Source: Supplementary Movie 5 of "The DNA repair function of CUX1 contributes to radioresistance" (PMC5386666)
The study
The authors ask whether CUX1, and the glycosylase OGG1 that it assists in repairing oxidized bases, affect how human cancer cells respond to radiation. In live cells they damage DNA along a line with a laser and follow fluorescently tagged proteins.

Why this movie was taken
It is a companion to the CUX1 movies, used to check what kind of DNA damage the laser makes. U2OS cells were transfected with Ku-mCherry (shown in red); Ku serves here as a marker for double-strand breaks. Cells were pretreated with Hoechst 33342, then given a single 405 nm laser line scan. Single panel, spinning-disk confocal, 40x objective, one frame every 5 s for about 5 min; the printed clock (h:min:s) runs from 0:00 to 4:55. The laser line's position and moment are not marked in the frames shown. No scale bar.

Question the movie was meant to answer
Does the distribution of Ku-mCherry change after laser micro-irradiation and, if so, where and when?

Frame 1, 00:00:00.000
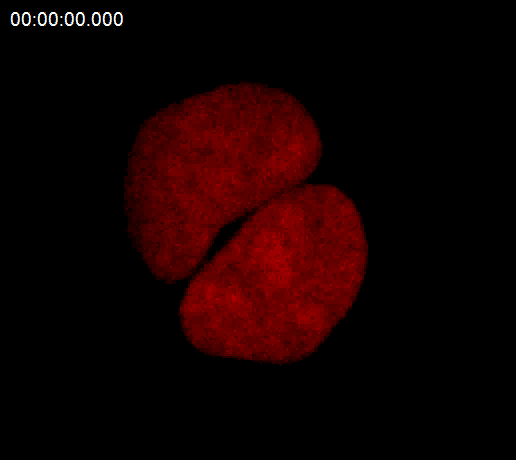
Ku works as a heterodimer, Ku70 with Ku80, forming a ring that threads onto broken DNA ends. In human cells generally it is very abundant, roams the nucleus by diffusion, and loads onto double-strand ends within seconds, where it recruits DNA-PKcs and the ligation machinery for non-homologous end joining. Oxidized bases, the substrates of OGG1, offer it no end to grip. Ku-mCherry can therefore test what the laser does: Hoechst bound to DNA absorbs 405 nm light and sensitizes the chromatin along the scanned line, and if double-strand breaks form there in number, Ku should be drawn from the nucleoplasm into a stripe.

At the first time point Ku is in its unrecruited state. Two closely apposed U2OS nuclei, from neighbouring cells or one binucleate cell, hold the tagged protein throughout, while the cytoplasm is dark, as expected for a protein imported into the nucleus. The lower nucleus contains about a fifth more Ku per area, with broad, soft-edged enrichments that are very probably nucleoli, where Ku is known to accumulate. A companion movie of the paper shows these same two nuclei with a GFP-tagged protein, probably CUX1, and that protein is depleted where Ku is enriched, as expected if it is kept out of nucleoli. Neither nucleus shows a line of Ku, so either the laser has not yet fired or any recruitment is still too slight to see.

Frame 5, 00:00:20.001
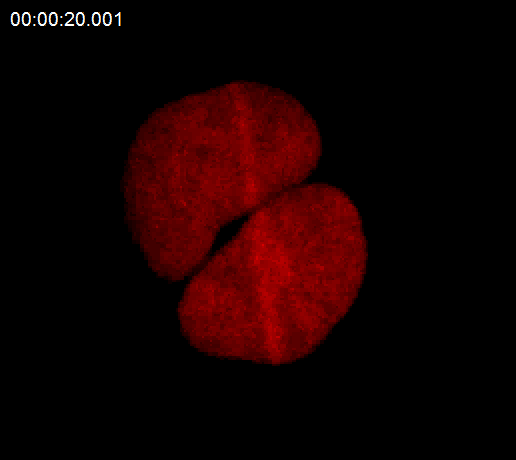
Ku is now leaving its free, roaming state and collecting on damaged chromatin. At 5 s neither nucleus has a line; by 10 s a faint one emerges in both, and by 20 s a narrow stripe of Ku-mCherry, only about 5-6% of a nucleus's length in width, spans both nuclei along a single common path. That shared track fits one laser scan crossing both. Both nuclei also brighten by about 7% overall in the step from 5 to 10 s, so the laser probably fired in that interval.

The stripe strengthens from frame to frame, from roughly 1.2 times the nucleoplasm at 10 s to 1.35-1.4 times at 20 s, as expected if diffusing Ku is captured progressively by broken ends. A direct optical effect should appear at once and not build up, although photoconverted Hoechst, which can emit into longer wavelengths (PMC6392149), could add a little to the first step. Since only about one or two Ku rings are thought to load per end in human cells, a visible stripe suggests many double-strand breaks; oxidized bases may lie there too, and in vitro Ku can also hold nicks or gaps. Most Ku remains nucleoplasmic. In the lower nucleus the stripe crosses the pre-existing central enrichment, so not all the signal there is recruitment.

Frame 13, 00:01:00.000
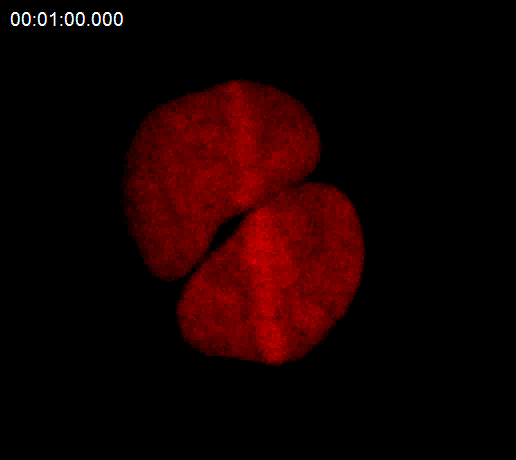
Ku keeps loading onto the damaged track, and the zone holding it widens. Over these 40 s the stripe climbs to about 1.5 times the surrounding nucleoplasm in both nuclei, with most of the rise in its crest done by 40-45 s. That slowing would fit free ends becoming occupied, so that capture and release approach balance.

The thin line at 20 s has become a softer band about 1.4-1.5 times as wide, in both nuclei. In Hoechst-sensitized U2OS cells hit with a 405 nm laser, PARP1 activity relaxes the damaged chromatin within the first minutes (PMC8589989), which would carry bound Ku outward; that is probably part of the cause here. Sparser breaks at the beam's edges filling later could also broaden it. A focus change is unlikely, because the companion GFP movie of the same nuclei shows a similar widening while the nucleoli stay crisp. Ku sliding along DNA covers far too little distance.

Nucleoplasm away from the stripe in the lower nucleus dims by about 4%, which fits depletion into the stripe. Bleaching does not explain it, since the total Ku signal of that nucleus does not fall. The small enrichment beside the stripe keeps its contrast, so this compartment does not visibly lose Ku to the damage.

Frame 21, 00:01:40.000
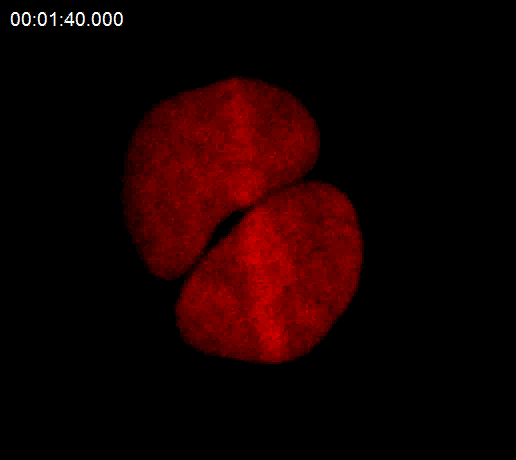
Ku loading is levelling off on the damaged chromatin, but the zone that holds it is still widening. Over these 40 s the crest of the stripe rises only slightly relative to the nucleoplasm, while its width grows by about another fifth in both nuclei, so that by 1:40 it is some 1.7 times as wide as at 20 s. The share of nuclear Ku lying in the band therefore still creeps up a little. The surrounding nucleoplasm holds plenty of Ku, so supply probably isn't what limits loading; more likely most accessible ends are occupied, with release matching capture. In other human cells Ku at laser damage falls into a fast-moving and a more stably bound population that both turn over (PMC8589989), so a steady stripe need not mean the same molecules stay put.

Continued widening fits chromatin relaxation that outlasts the first minute, carrying Ku-bound ends outward while few new ones are added; late filling of sparse breaks at the beam's edges would look much the same. Both nuclei are also slowly brightening overall, too fast to be newly made Ku, so only the stripe relative to the nucleoplasm is a safe measure. The bulge on one flank in the lower nucleus lies at the pre-existing central enrichment, probably a nucleolus, and is not spreading.

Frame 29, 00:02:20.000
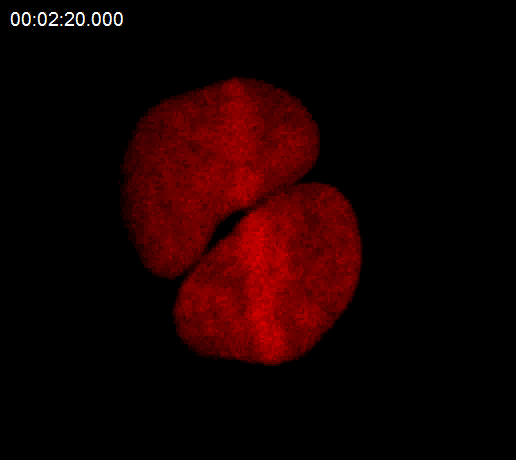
Ku stays loaded on the damaged chromatin, with little net gain and no release over these 40 s: the stripe holds at about 1.5-1.6 times the nucleoplasm in both nuclei. In the upper nucleus the band goes on broadening to roughly twice its width at 20 s, mainly toward the larger side of the nucleus. That softening lasts several frames, so it is more than a momentary focus change and probably marks the end of the chromatin's relaxation. In the lower nucleus the width has nearly settled.

The lasting stripe suggests that Ku-binding ends persist two minutes after the scan. That is plausible: in mammalian cells Ku left soft-X-ray tracks with a half-life of about 12 min (PMC3510491), and Ku trapped on joined DNA must be actively extracted, partly by the p97 ATPase (PMC5577460). The stripe's axis stays within a fraction of its own width, so broken chromatin relaxes locally and does not roam. In other mammalian cells, most break ends move only slightly over minutes, which helps keep the correct partners close enough to rejoin.

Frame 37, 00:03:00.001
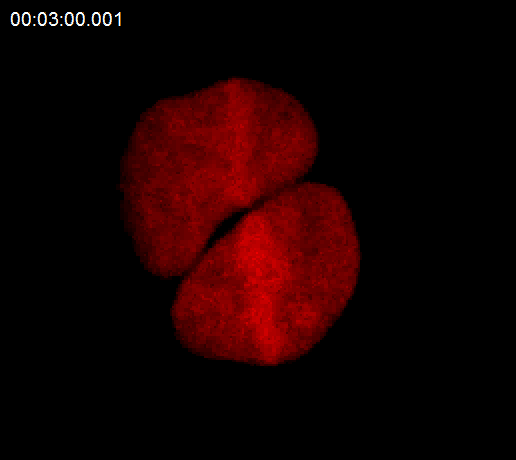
Ku remains at steady occupancy on the damaged chromatin, with no sustained gain or release in either nucleus. In the upper nucleus the stripe tightens slightly by 3:00 but stays about twice as wide as at 20 s, so the spread of Ku-bearing chromatin is lasting and not a passing blur. In Hoechst-sensitized U2OS cells generally, the first wave of PARP-dependent relaxation is over within about four minutes of the laser (PMC8589989), which fits a width that has mostly settled. The central bulge and the smaller enrichment beside the stripe also persist in the lower nucleus, as expected if they are nucleoli and not damage sites.

The upper nucleus's outline starts to become shallowly indented, a short way to one side of the stripe's outer end. Cytoskeletal forces probably deform the envelope there, though a slight tilt could look similar, and nothing shows that the damage causes it. The stripe keeps its place in the nucleus, which fits Ku held on chromatin that stays locally anchored. A flat signal reports only net occupancy: slow repair would give it, and so would release balanced by fresh loading.

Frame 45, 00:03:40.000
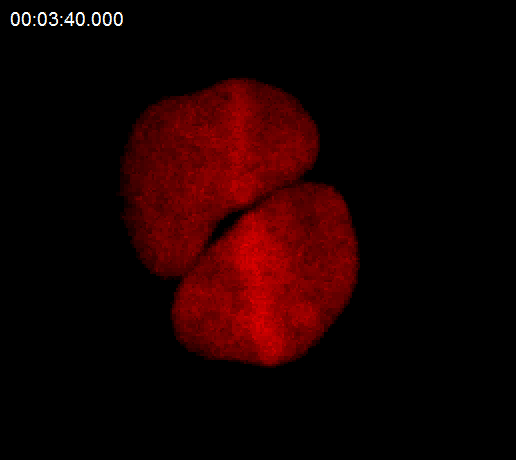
Ku stays at steady occupancy on the damaged chromatin, with no gain, release or spreading beyond frame-to-frame flicker. The stripe keeps its track and its height relative to the nucleoplasm, about 1.5 times in the upper nucleus and 1.65 times in the lower. The central bulge in the lower nucleus looks more diffuse at 3:40, and the smaller enrichment beside the stripe softens a little, but these changes are too small to read as Ku redistributing. The upper nucleus's indentation deepens over these 40 s and is now clearly beside the stripe's outer end; slow bending of the envelope is likely, though its cause is not shown.

The plateau need not mean that nothing is being repaired. Some breaks may be joined and cleared while new ends appear: in other systems, excision of closely spaced oxidized bases on opposite strands can create delayed double-strand breaks. Slow repair alone explains the plateau more simply, and this movie cannot separate the two. Nor can Ku reveal how many base lesions, which OGG1 would handle, lie along the same track.

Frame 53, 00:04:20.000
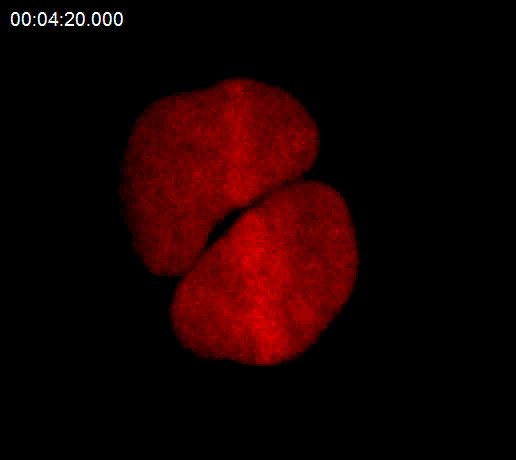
Ku remains on the damaged chromatin: both nuclei keep the stripe on its original track at 4:20. In the upper nucleus its height and width are steady. In the lower nucleus the band grows a little broader and its height above the nucleoplasm eases, from about 1.65 to 1.6 times. This trend holds over many frames, yet it comes mostly from brightening of the surrounding nucleoplasm, so it is too slight to call release; a little further chromatin spreading or a slow tilt would also produce it. A bright speck near that nucleus's edge at 4:15 is gone 5 s later and is probably noise, not a new repair focus. The upper nucleus's indentation is slightly deeper again.

The lower nucleus has the brighter stripe, but that need not mean more breaks. It also holds more tagged Ku, and Ku-mCherry probably shares the ends with abundant untagged Ku, so stripe brightness depends partly on the tagged fraction. The similar persistence in both nuclei is more informative. In S/G2 human cells generally, MRE11 and CtIP can clear Ku from ends to allow resection; wholesale clearance of this kind is not evident here, although loss at a subset of breaks would be hidden.

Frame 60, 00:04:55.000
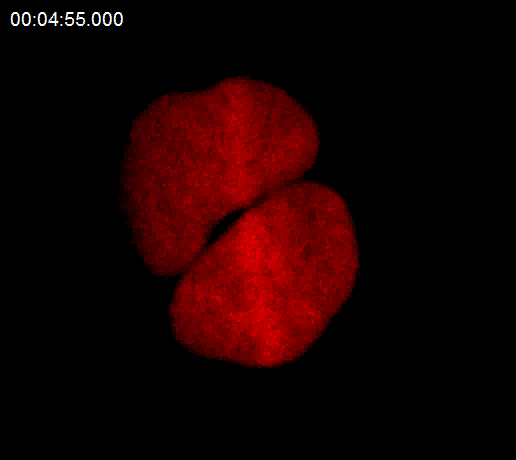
Ku ends the recording still held on the damaged chromatin, with no clear gain or release over these last 35 s. The stripe keeps its track in both nuclei at 4:55, about twice as wide as at 20 s and still about 1.55 times the nucleoplasm, where Ku remains plentiful. The notch in the upper nucleus, beside the stripe's outer end, is now nearly twice as deep as at 3:00.

Taken together, Ku-mCherry moves from a diffuse pool to a line shared by both nuclei. The line appears by 10 s and its crest is mostly filled by 40-45 s, but it goes on widening for about two minutes, and the Ku gathered along it levels off between about 1:40 and 2:00. That is good evidence that this Hoechst-sensitized laser makes double-strand breaks. It is not exclusive evidence: in vitro, Ku can also bind nicks, gaps and poly(ADP-ribose), so part of the stripe could reflect single-strand damage or PARP activity. Proteins such as CUX1 or OGG1 gathering on a similar line would therefore probably meet mixed damage, and their recruitment alone would not identify the lesion.

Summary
Ku, a Ku70/Ku80 ring, diffuses through the nucleus until it threads onto broken DNA ends, where it starts non-homologous end joining. At 0:00 Ku-mCherry fills both nuclei without a line, with extra Ku in what are very probably nucleoli. A faint stripe appears by 10 s and a narrow one crosses both nuclei by 20 s, as expected after one laser scan through Hoechst-sensitized chromatin. The stripe's crest is mostly filled by 40-45 s, but the band keeps widening, to about 1.4-1.5 times its 20 s width at 1:00 and roughly twice by 2:20, and the Ku gathered along it levels off between about 1:40 and 2:00. From then to 4:55 the stripe persists in both nuclei at about 1.5-1.65 times the nucleoplasm, with only a slight late softening in the lower nucleus. The plateau probably reflects capture balanced by release at mostly occupied sites. Its persistence fits the slow loss of Ku from damage in other mammalian cells, with a half-life of about 12 min (PMC3510491), although ongoing repair offset by new breaks would look the same. The stripe keeps its place within each nucleus, so the damaged chromatin probably stays locally anchored.

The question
Yes: Ku-mCherry redistributes from a diffuse nuclear pool into a line crossing both nuclei. The movie answers where and when clearly. There is no line at 0:00 or 5 s, it emerges by 10 s, is distinct at 20 s and strong at 1:00, and remains at 2:20, 3:40 and 4:55. The firing moment is not marked, but both nuclei change brightness together between 5 and 10 s, so the laser probably fired then.

The movie answers only partly what damage the laser makes. Ku recruitment strongly supports double-strand breaks, but it neither counts them nor excludes oxidized bases or single-strand breaks. In other work a 405 nm laser draws Ku70 to its track even without a sensitizer, and lasers generally make mixed damage (PMC6690239). A companion movie shows the same two nuclei with a GFP-tagged protein, probably CUX1, gathering on the same line, so Ku and that protein meet on the same damaged track. Two nuclei, without a no-Hoechst or no-laser control, limit generality.

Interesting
The stripe about doubles in width between 20 s and 2:20. The companion movie shows similar widening while nucleoli stay crisp, so focus is an unlikely cause. PARP1-driven chromatin relaxation could explain it, as in other Hoechst-sensitized U2OS cells (PMC8589989); later filling of the beam's edges could too. Confidence is high for the widening, moderate for its cause. Photoactivated histone H2B, with and without a PARP inhibitor, would test it.

Ku levels off while nucleoplasmic Ku remains plentiful, so sites, not supply, probably limit loading. In the paper's OGG1 movie, by contrast, the line peaks within about 20 s and has lost roughly half its contrast by 2 min, so Ku seems to stay far longer than the glycosylase. Confidence is moderate for the plateau, lower for its cause. Varying the laser dose would show whether the plateau scales with damage, and bleaching the stripe would measure exchange.

The upper nucleus indents beside the stripe's outer end from about 3:00, and the notch nearly doubles in depth by 4:55. The companion movie shows it too. Confidence is high for the shape change, low for a link to damage; cytoskeletal force or tilt could suffice. Z-stacks with a lamin marker, in irradiated, mock-irradiated and actin-inhibited cells, would separate these.

